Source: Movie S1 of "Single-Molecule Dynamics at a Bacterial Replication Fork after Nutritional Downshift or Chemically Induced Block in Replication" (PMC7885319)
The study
The authors track single molecules of three DNA replication proteins (helicase DnaC, primase DnaG and polymerase DnaE) in live Bacillus subtilis, in unperturbed growth and after treatments that interfere with replication.

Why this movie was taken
It is an example of the raw tracking data for DnaC in untreated, exponentially growing cells. DnaC-mVenus, made from its own gene locus, is the only DnaC in the cell. Signal is mVenus fluorescence excited at 514 nm; strong laser light bleaches most molecules so that the few left can be followed, and newly folded ones can appear later. Single panel, shown as a heat map (blue low, yellow to red high). White outlines mark two cells; small red circles probably mark spots detected by software, though the paper does not explain them. Stream acquisition at 20 ms intervals, played at 50 frames/s (stated as real time), 500 frames. A small clock is at top left, hard to read. No scale bar.

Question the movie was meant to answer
Where in the cell do DnaC molecules appear, and how do they move over time?

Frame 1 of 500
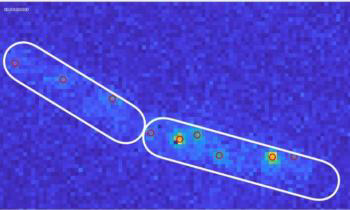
These two *Bacillus subtilis* cells, lying pole to pole, are filmed in undisturbed exponential growth, when their chromosomes should be replicating. DnaC is the replicative helicase (the counterpart of *E. coli* DnaB). Other work shows that six subunits form a ring, loaded with the help of DnaD, DnaB and DnaI, which unwinds the parental duplex ahead of the polymerases and recruits the primase DnaG. All DnaC here carries mVenus, so the signal can come from helicase working at a fork and from helicase off the fork. The movie asks which molecules stay put, as expected when bound at a fork, and which roam through the cell.

At the start, DnaC is concentrated at two strong sites in one cell, one near the pole facing its neighbour and the other about two-thirds of the way along the cell. These are probably replication forks or replisome clusters, and since one ring could carry six mVenus, each may contain several fluorophores. Two weaker spots and a faint haze between them fit fewer or moving molecules. The neighbour shows only diffuse signal and faint detections, perhaps because more of its mVenus is bleached; this need not mean that it lacks forks. A single 20 ms frame cannot separate bound from mobile DnaC.

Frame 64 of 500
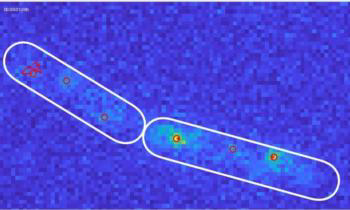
The two cells now show DnaC in two states. In the cell with strong sites, helicase stays at the same two places for about 1.3 s, through some sixty exposures. Free protein would normally leave so small a spot within a few exposures, so this supports DnaC bound at forks, although position alone does not show unwinding. The relative brightness of the two sites shifts back and forth, which could come from mVenus blinking, bleaching, focus or DnaC exchange. In *E. coli*, the helicase stays on the fork for minutes while polymerases exchange within seconds.

In the neighbour, most DnaC moves. Red tracks wander through the mid-cell, as expected for helicase diffusing or briefly touching DNA. Near its outer pole, a focus becomes prominent and holds position for at least 0.2 s; by now only a faint wandering track lies nearby. This is probably a short binding event ended by release or bleaching. The display scale seems to vary, so only comparisons within a frame are safe.

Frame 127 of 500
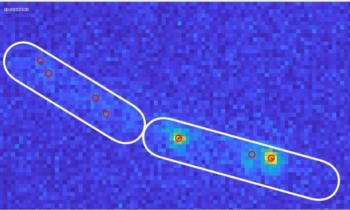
The same two sites in the fork-bearing cell still hold DnaC after about 2.5 s, strengthening the case for helicase bound at forks. Either site may be the stronger at a given moment, with no lasting trend. The near site falls to about a third of its signal for almost 0.2 s (about 1.8–1.9 s) and then recovers at the same position, which fits mVenus blinking better than helicase being unloaded and reloaded.

At about 2.0 s a DnaC track comes in from deeper in the cell to a place just inward of the near fork, and for about 0.2 s the signal there rivals the fork's own. Because the same place was also lit during the first 0.6 s, it may be a second binding place beside the fork, although the track could be mislinked. About 0.2 s later a mobile DnaC appears farther inward and wanders off across the cell, while weaker spots come and go beside the far site and near both poles.

In the neighbour, DnaC makes both compact and lengthwise tracks, fitting a mix of brief confinement and diffusion. No site there becomes a lasting focus. If forks are present, their helicases are probably dark and not quickly replaced by fluorescent ones; alternatively, this cell may have no active forks now.

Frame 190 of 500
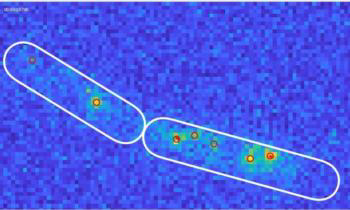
DnaC still sits at the same two sites in the fork-bearing cell at about 3.8 s, so the case for fork-bound helicase holds. By the latest frame, however, both foci stand out less from the background, so probably fewer mVenus are emitting there. Bleaching or blinking would do this without helicase leaving, and one frame cannot establish a lasting loss.

Between the forks, mobile DnaC mostly makes short, angular tracks, as expected for helicase diffusing through the nucleoid with brief DNA contacts. At about 3.4 s, though, a DnaC that had lingered just inward of the near fork runs about half the distance to the far one within some 80 ms, a switch from confinement to free movement if the track follows one molecule. A spot has reappeared just inward of the far fork, close to where one was seen earlier, after being absent in between. It could be a new visitor or a nearby, intermittently fluorescent fork.

In the neighbour, DnaC detections recur around one region in the half nearer its companion, including a compact track, and a distinct focus now lies there. This hints at a preferred binding site, so a sparsely fluorescent fork is now more plausible, though separate chance encounters would also fit.

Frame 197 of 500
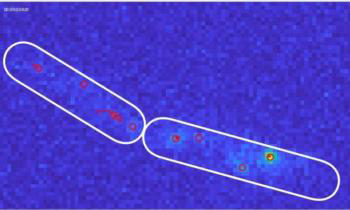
The far fork now outshines everything else in its cell, so the fading noted at 3.8 s was not a lasting loss of helicase there. Over about 0.14 s the near site first becomes the stronger, then the balance reverses sharply, and the far focus stands well above the background and the near one. Both sites keep their positions, so DnaC is probably still bound at each. The reversal could reflect mVenus recovering from a dark state, or fluorescent DnaC joining the far site.

The DnaC signal just inward of the far fork shifts from exposure to exposure and once goes undetected, which favours mobile visitors over a second, fixed fork.

In the neighbour, the recent focus fades almost at once. A DnaC track then starts close by, heads toward the companion and compacts into a short back-and-forth path. If this is the same molecule, it left a brief binding site and was confined again; this weakens the idea of a sparsely fluorescent fork there.

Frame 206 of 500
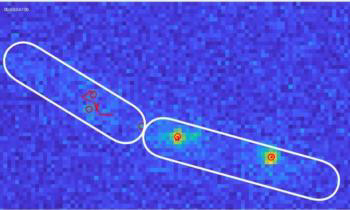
DnaC remains at both fork sites, but the far site's lead disappears within about 0.2 s. The far focus dominates for roughly the first half of this interval, then the near one rises beside it until the two are similar. The background now looks brighter under the changing display scale, so part of this probably reflects dimming at the far site. Such fast swings fit mVenus blinking or a few fluorescent subunits arriving or leaving better than whole helicases being unloaded.

Mobile DnaC is detected several times just inward of the near fork, where a faint extension of signal now lies, and in mid-cell. These are probably molecules passing by or briefly touching DNA; none is shown joining the fork.

In the neighbour, the tracked DnaC leaves its confined spot near the companion, pauses briefly, then wanders back toward mid-cell. If linked correctly, its confinement lasted only a few exposures, as expected for transient contact rather than fork engagement. The compact track near the outer pole also spreads and ends, through movement or loss of fluorescence.

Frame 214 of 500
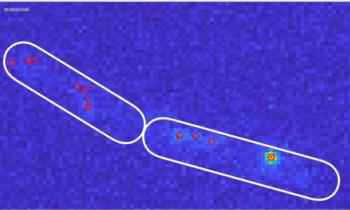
DnaC holds at the far fork while the near fork's signal drops sharply within about 60 ms, leaving it hardly stronger than two faint detections just inward of it. The whole background darkens too, so under the changing display scale the far focus has probably brightened as well. Because a similar imbalance at about 3.9 s reversed, blinking remains likelier than fork loss. So abrupt a drop suggests that only a few mVenus were emitting at the near site; release of a whole helicase would look the same until the signal returns.

Between the forks, DnaC briefly forms a distinct, slightly smeared spot that is gone within two exposures. This fits a mobile molecule slowing or touching DNA, with no sign of it joining a fork.

In the neighbour, DnaC spreads into a broad mid-cell patch, probably several molecules or one moving during the exposure, then yields scattered detections and short tracks. Others appear near the outer pole, but no stable focus forms.

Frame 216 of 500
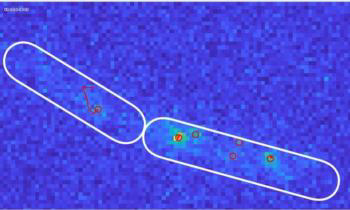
DnaC fluorescence returns to the near fork within one 20 ms exposure, at the same position, so the recent drop there was not a lasting loss of helicase. In that same exposure the far fork loses about half its signal, and after 40 ms it is down to about a third, also without moving. Unloading a ring and loading a new one, which other work shows needs loader proteins, is unlikely this fast. More probably, mVenus on bound helicase left a dark state at one site while others went dark or bleached at the other; a fluorescent DnaC arriving at the near site, or one leaving the far site, could also contribute. The two changes need not be linked.

Just inward of the near fork, weaker DnaC signal recurs in almost the same place over these three exposures. This hints at a brief DNA contact, or successive visitors, beside the fork. Detections farther along the cell change place each time, as expected for mobile DnaC.

In the neighbour, DnaC near the outer pole is no longer detected, through movement or loss of fluorescence. The mid-cell track makes short steps toward the companion without settling into a focus.

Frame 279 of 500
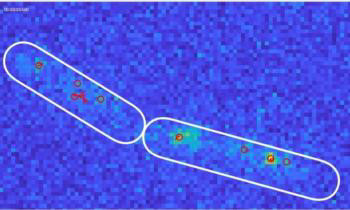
DnaC fluorescence at the far fork vanishes within one 20 ms exposure at about 4.6 s, the sharpest fall so far, and the site stays dark or faint for about 0.3 s before a focus returns in the same place. It then dims and recovers repeatedly, but at about half of its earlier strength, and the near fork too has lost about a third. Blinking explains the reversible part; the lower level fits bleaching of mVenus on helicase that stays bound. Replacement by another labelled DnaC during the dark spell cannot be excluded.

While the far fork is dark, DnaC just inward of the near fork becomes prominent. A track reaches this spot from across the cell's width, and for about 0.3 s the signal there matches or exceeds the fork's. It then fades and returns to nearly the same place at about 5.3 s. Since this place was also lit at about 2.0 s, chance passage looks less likely. It could be a favoured DNA contact site, or a second fork resolved from its partner; in other work sister forks of *B. subtilis* stay close together but separate at times [PMC5293282].

In the neighbour, DnaC still alternates between compact tracks and longer excursions. Detections recur near the outer pole, at shifting positions, so no stable fork focus emerges.

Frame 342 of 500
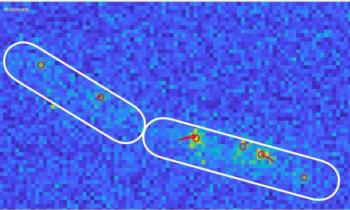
DnaC at the near fork loses almost half of its signal within about 20 ms at roughly 6.5 s, and the fork is undetected at about 6.6–6.7 s and again at 6.8 s. DnaC at the place just inward of it keeps roughly its earlier strength and so now stands out, with tracks linking the two. A molecule may have moved across, but mislinking is as likely if mVenus went dark at one place while it shone at the other. Because this inward spot recurs in almost the same position, a second fork or favoured DNA contact looks likelier than chance visits.

At the far site, a mobile DnaC briefly lies off toward the outer pole at about 6.4 s while the fork is weak, and the fork focus recovers within 0.2 s. Another DnaC then roams from beside the fork toward mid-cell and back, over about 0.15 s, while the fork is lit separately, so these are at least two molecules. By 6.8 s the fork position itself is faint and the strongest spot lies slightly inward, which fits a visiting molecule better than a displaced replisome. Bleaching or blinking could explain both weakened sites; helicase unloading is not shown.

In the neighbour, DnaC wanders from the outer pole and through mid-cell, still without a lasting focus.

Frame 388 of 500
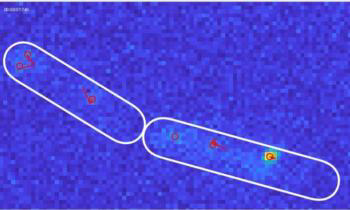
DnaC is again seen at both long-lived fork sites, so their darkness at 6.8 s was not complete helicase loss. The near fork, however, returns only at about half the strength it had before 6.5 s, or a third of its starting level, as expected if most of its mVenus has now bleached. The fork and the spot just inward of it are repeatedly lit together. This indicates separate DnaC molecules at two places, and makes the earlier track linking them less convincing as one molecule's move. At other moments only one of them shows, which fits a nearby contact site or a second, intermittently fluorescent fork.

The far site likewise shows side-by-side DnaC before settling back to one focus at its original position, favouring a visiting molecule over replisome movement. By 7.8 s this focus dominates both cells and the near fork is barely detected; mVenus recovery or an arriving fluorescent DnaC could explain it.

Mobile DnaC still crosses mid-cell. In the neighbour, helicase wanders and twice forms a distinct mid-cell focus in much the same place, at about 7.4 and 7.6 s, each gone within about 0.1 s. This again suggests brief binding, now at a site that may be preferred.

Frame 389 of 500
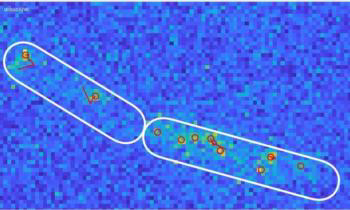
DnaC at the far fork loses most of its lead within one 20 ms exposure, yet a weaker signal remains at the same position. This loss fits one or a few mVenus going dark, or a briefly fluorescent DnaC departing, while other labelled helicase may stay bound. Loss of the whole helicase complex is not shown.

With that focus dimmer, the rescaled display lifts the background too, so the many spots now detected through this cell are probably mostly a pool of dim, mobile DnaC that was already there, not a sudden influx. Some isolated detections could be noise. One lies just inward of the far fork, and two flank the end of the earlier mid-cell track, so its continuation is ambiguous. The near fork has no clear focus.

In the neighbour, DnaC near the outer pole and in mid-cell is detected again after only short steps. The outer-pole spot now compares with those in the other cell, so the faintness noted at 7.8 s was partly a display effect.

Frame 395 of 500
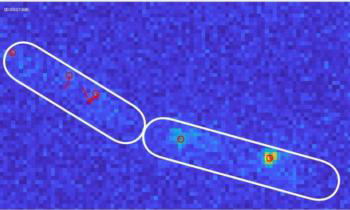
DnaC fluorescence recovers at the far fork, so the loss at 7.8 s was again temporary. The signal stays modest for two more exposures, with a broader patch toward the outer pole, then jumps within one 20 ms exposure to dominate both cells at the original position. mVenus leaving a dark state on bound helicase explains this best, although a labelled DnaC could have joined from that nearby pool.

Near the other fork, DnaC first lights a smeared region spanning two neighbouring places. The inner side is strongest for about 80 ms, then a track leads off sideways and a weaker focus remains nearer the companion cell. This fits adjacent contact sites or two close forks, but which focus is the fork is uncertain here.

In the neighbour, mid-cell DnaC steps back and forth within a small region throughout, suggesting short-lived confinement. DnaC at the outer pole crosses the cell's width, then is lost; later polar detections may be another molecule.

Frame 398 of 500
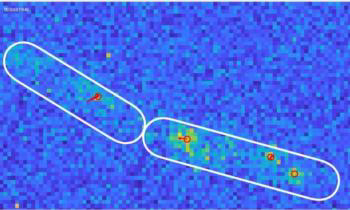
DnaC at the far fork loses its brightness again. The burst, about 0.1 s long in all, ends within one 20 ms step, leaving a focus of about a third of its signal at the same position. Some labelled helicase therefore probably remains bound while mVenus goes dark or a labelled DnaC leaves. As the burst ends, a DnaC spot appears toward the outer pole, then a stronger one shows nearby at a different position. Either could be a departing molecule, but no track links them to the fork, so a separate mobile helicase is equally possible.

Near the other fork, DnaC first forms one focus, then within an exposure smears inward as its track steps that way. This again fits two adjacent binding sites. Part of the haze now visible along this cell reflects display rescaling as the far focus dims.

In the neighbour, mid-cell DnaC stays almost in place through all four exposures, extending its confinement to roughly 0.2 s, too brief to establish a fork. The other detections there disappear, through movement or loss of fluorescence.

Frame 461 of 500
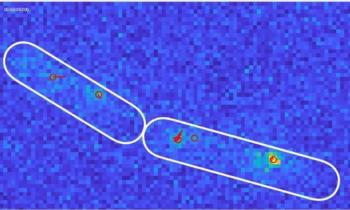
DnaC in the neighbour now behaves as if bound: its mid-cell focus, already confined at 7.9 s, becomes bright at 8.0 s, is detected in nearly every exposure until 8.8 s, and at 8.3 s is the strongest spot in either cell. It then weakens but stays in almost the same place to 9.2 s, while detections toward the outer pole keep changing position. Lasting over a second, this outlives the earlier contacts there, so I would revise my view that this cell lacks a lasting focus. A sparsely fluorescent fork is now plausible, although successive molecules at one DNA site could look similar.

At the far fork of the other cell, DnaC signal stays at only about a quarter of its starting level for almost a second, from about 8.1 to 9.0 s. A faint spot nevertheless keeps recurring at the site, and at 9.1 s the focus recovers at its original position, ending as the strongest signal. Helicase has probably stayed bound with most of its mVenus dark, though a newly fluorescent DnaC joining the site could also restore the signal; none is shown arriving.

At the near end, DnaC repeatedly lights two places, sometimes together and sometimes with only one prominent. This strengthens the case for two neighbouring binding sites, probably separated forks, and the short track joining them at 9.0 s may simply link different molecules.

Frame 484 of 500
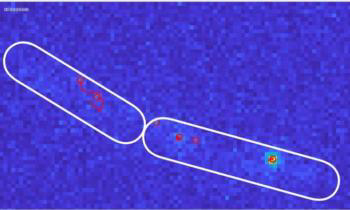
DnaC keeps returning to the fork sites at about 9.7 s. At the far fork, the focus dims and is missing from its usual place at about 9.3 s, while a short track leads sideways from it toward the long wall. Within an exposure or two a focus is back, with a track leading to it from that side. Helicase may have been displaced slightly and returned, but a passing DnaC linked to a dark fork is equally plausible. The burst at 9.7 s, which dwarfs everything else, probably reflects mVenus recovery or added labelled DnaC.

At the other end, the outer of the two adjacent sites leads first, then the inner one for about 0.14 s, then both are lit together. DnaC at both ends of the connecting track again favours two binding sites over one shuttling molecule. Their faintness now is partly display scaling.

In the neighbour, the mid-cell focus holds its place until about 9.3 s, roughly 1.3 s after it became bright, and then is lost. Detections reappear near it at about 9.5 s, but these shift and trace wide, looping tracks. So long a dwell points to DnaC that was bound and then bleached or was released; the mobile DnaC seen now does not tell which, nor whether the site was a fork.

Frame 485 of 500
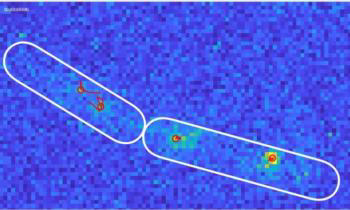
DnaC at the far fork loses most of its burst within one 20 ms exposure but stays bound, or at least stays put: the focus holds its position and is still the strongest in either cell, while the rescaled background rises around it. This abrupt drop, like those at 7.8 and 7.9 s, fits mVenus going dark or a labelled DnaC departing, with other labelled helicase remaining. Weaker signal beside the focus could be a passing molecule or noise.

At the near end, DnaC at the outer of the two adjacent sites is now a clear focus, so its faintness a moment ago was largely display scaling. The inner site is no longer detected separately; a broad, dim patch spreads inward instead, as expected if DnaC there is moving or weakly fluorescent.

In the neighbour, two mid-cell detections each make a short step and stay apart. This suggests at least two DnaC molecules, still mobile, and adds no support for a stable fork there.

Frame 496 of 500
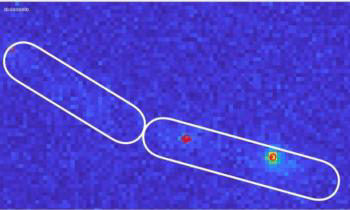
DnaC ends this stretch, at about 9.9 s, bound or confined at both ends of the fork-bearing cell. The far fork stays weak for roughly 0.14 s after its burst, then climbs within about 40 ms to dominate both cells, all at one position. It now shines about as brightly as in the first seconds, although the rest of the cell has dimmed, so several mVenus there probably left dark states together or labelled DnaC was added. Recovery without displacement fits either better than a ring being unloaded and replaced.

At the near end, DnaC first spreads inward and lights two places together, one closer to the companion. The signal then gathers at a point slightly inward of the earlier outer focus, and the track there turns compact for about 0.1 s. This probably reflects DnaC confined at one of the neighbouring sites, though blurred signal from two close sites could also give an intermediate position. Its faintness at the end is partly display scaling.

In the neighbour, the mid-cell pair gives way to scattered detections that change place, and only a faint one remains by the outer pole. Mobile DnaC fits this better than a stable fork, although some detections may be noise.

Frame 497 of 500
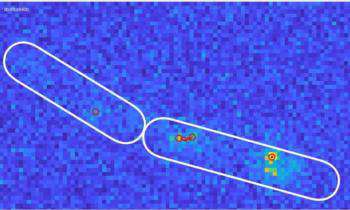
DnaC at the far fork loses most of its lead within one 20 ms exposure yet keeps its position, so its latest burst, like the one at 9.7 s, was short. mVenus going dark, or a labelled DnaC leaving, would explain this while other labelled helicase stays bound. A separate, weaker patch now lies beside the focus, across the cell's width toward the opposite wall. It could be a DnaC that has just left, a passing molecule or a second helicase nearby, but no track links it to the fork, and display rescaling may have revealed signal already there.

At the near end, DnaC is detected at two places flanking the point where the track had been compact. The intermediate position I took as probable confinement at one site may therefore have been blurred signal from two, although one molecule stepping away while another lit up is also possible.

In the neighbour, the outer-pole detection is gone and a faint one appears in the half nearer the companion, too far away to be confidently the same molecule.

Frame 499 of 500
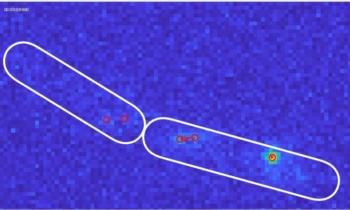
DnaC remains at the far fork and regains its lead within about 40 ms without changing position, completing another cycle of dimming and recovery. As before, this fits mVenus blinking or exchange of labelled subunits on a persistent complex better than loss of the helicase. The patch across the cell's width gives way to a weaker detection slightly nearer the outer pole, then only haze. This fits a mobile DnaC passing by better than a second stable helicase, although display rescaling also hides dim signal.

At the near end, DnaC goes from two detected places to only the inner one, then back to two at nearly the original positions. That return favours two neighbouring binding sites, possibly separate forks, over the single confined site I proposed at 9.9 s.

In the neighbour, one faint DnaC detection shifts little for one exposure, then two appear closer to the companion. One may have moved while another became fluorescent, but identities are uncertain and no stable fork is shown.

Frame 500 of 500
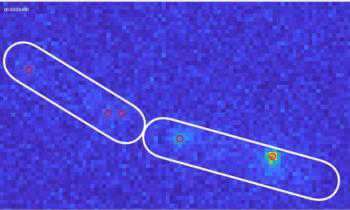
DnaC ends the movie, after about 10 s, still held at the far fork, where the focus keeps its place and its lead through this last exposure. The weak signal trailing from it across the cell's width could be a passing molecule.

At the near end, DnaC at the outer of the two adjacent sites stays exactly where it was while the inner one is no longer detected separately, leaving a dim patch on that side. Shortly before, the inner site was the only one detected. Each site can therefore be lit without the other, which again favours two binding places, possibly separated forks, over one shuttling molecule.

In the neighbour, the two DnaC detections near the companion make only short steps, hardly beyond the localisation error expected for such dim spots, and another appears by the outer pole, too far away to be either of them. Over the whole movie, one cell keeps helicase at fork-like sites while DnaC signal in both cells falls to about half, as expected from bleaching. The neighbour shows mainly mobile DnaC with brief contacts, apart from one mid-cell focus that held for more than a second, so a sparsely labelled fork there cannot be excluded.

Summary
DnaC is the replicative helicase: other work shows that six subunits form a ring that unwinds DNA at a replication fork. Over about 10 s, one cell kept DnaC at two main sites, near the pole facing its neighbour and about two-thirds of the way along the cell. They lie almost half a cell length apart, the spacing of two replisome pairs in *B. subtilis* cells that have re-initiated replication [PMC5293282], though no fork marker confirms this. A spot just inward of the near site was lit on and off from the first second, so that site probably has two binding places. DnaC signal in both cells fell to about half. The far site stayed bright until 4.6 s, then went dark for 0.3 s, ran at about half strength, was faint from 8.1 to 9.0 s and was back at its starting brightness by 9.9 s. The near site dropped at about 6.5 s to roughly a third of its starting level and stayed low. All returns were to nearly the same positions. Bleaching plus mVenus blinking on bound helicase explains this best; *E. coli* helicase stays at forks for tens of minutes [PMC5403216]. Other DnaC wandered between the sites. In the neighbour DnaC mostly moved, but a mid-cell focus held its place from about 8.0 to 9.3 s.

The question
The movie answers partly. DnaC appears mainly at two recurring sites in one cell (frames 1, 206 and 500; unequal at 388 and 484) and throughout both cells as weaker, changing detections. It shows two behaviours: long-lived localisation, probably fork binding, and movement with brief confinement, clearest in the neighbour (frames 206, 388 and 484). That contrast is clear. In the companion movie of the primase DnaG, the brightest places lit up only in short bursts, so the persistence seen here is not simply a property of mVenus. Whether molecules exchange between forks and the mobile pool is not shown: tracks sometimes met bright sites, but dim spots may be mislinked, and several mVenus may share one focus. Binding times and bound fractions need many cells and corrections for bleaching and blinking.

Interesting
1. The far fork brightens or dims severalfold within 20–40 ms without moving (frames 228–229, 388–398, 493–499), and regains its starting brightness after almost a second near darkness. This could be blinking or labelled DnaC arriving; I am confident of the swings, not their cause. Imaging fixed cells and a stable HaloTag dye would separate these.

2. Beside the near fork, DnaC lights a second place about two-fifths of a cell width away (frames 101, 241 and 484), together with the first or alone. It may be the sister fork, since sister forks in *B. subtilis* stay close but separate at times [PMC5293282], or a favoured DNA contact; good confidence in two places, low in their identity. Co-imaging a polymerase clamp-loader marker such as DnaX and a labelled origin would test this, as would blocking initiation.

3. Two touching cells differ: one holds DnaC foci throughout, the other mainly mobile DnaC with one focus that lasted about 1.3 s (frames 403–467) and at 8.3 s was the strongest spot in either cell. They may differ in replication stage, or the neighbour's fork helicase may be mostly bleached; low confidence in either. A pre-bleach image, a DnaX marker and DNA-synthesis labelling across many pairs would tell.

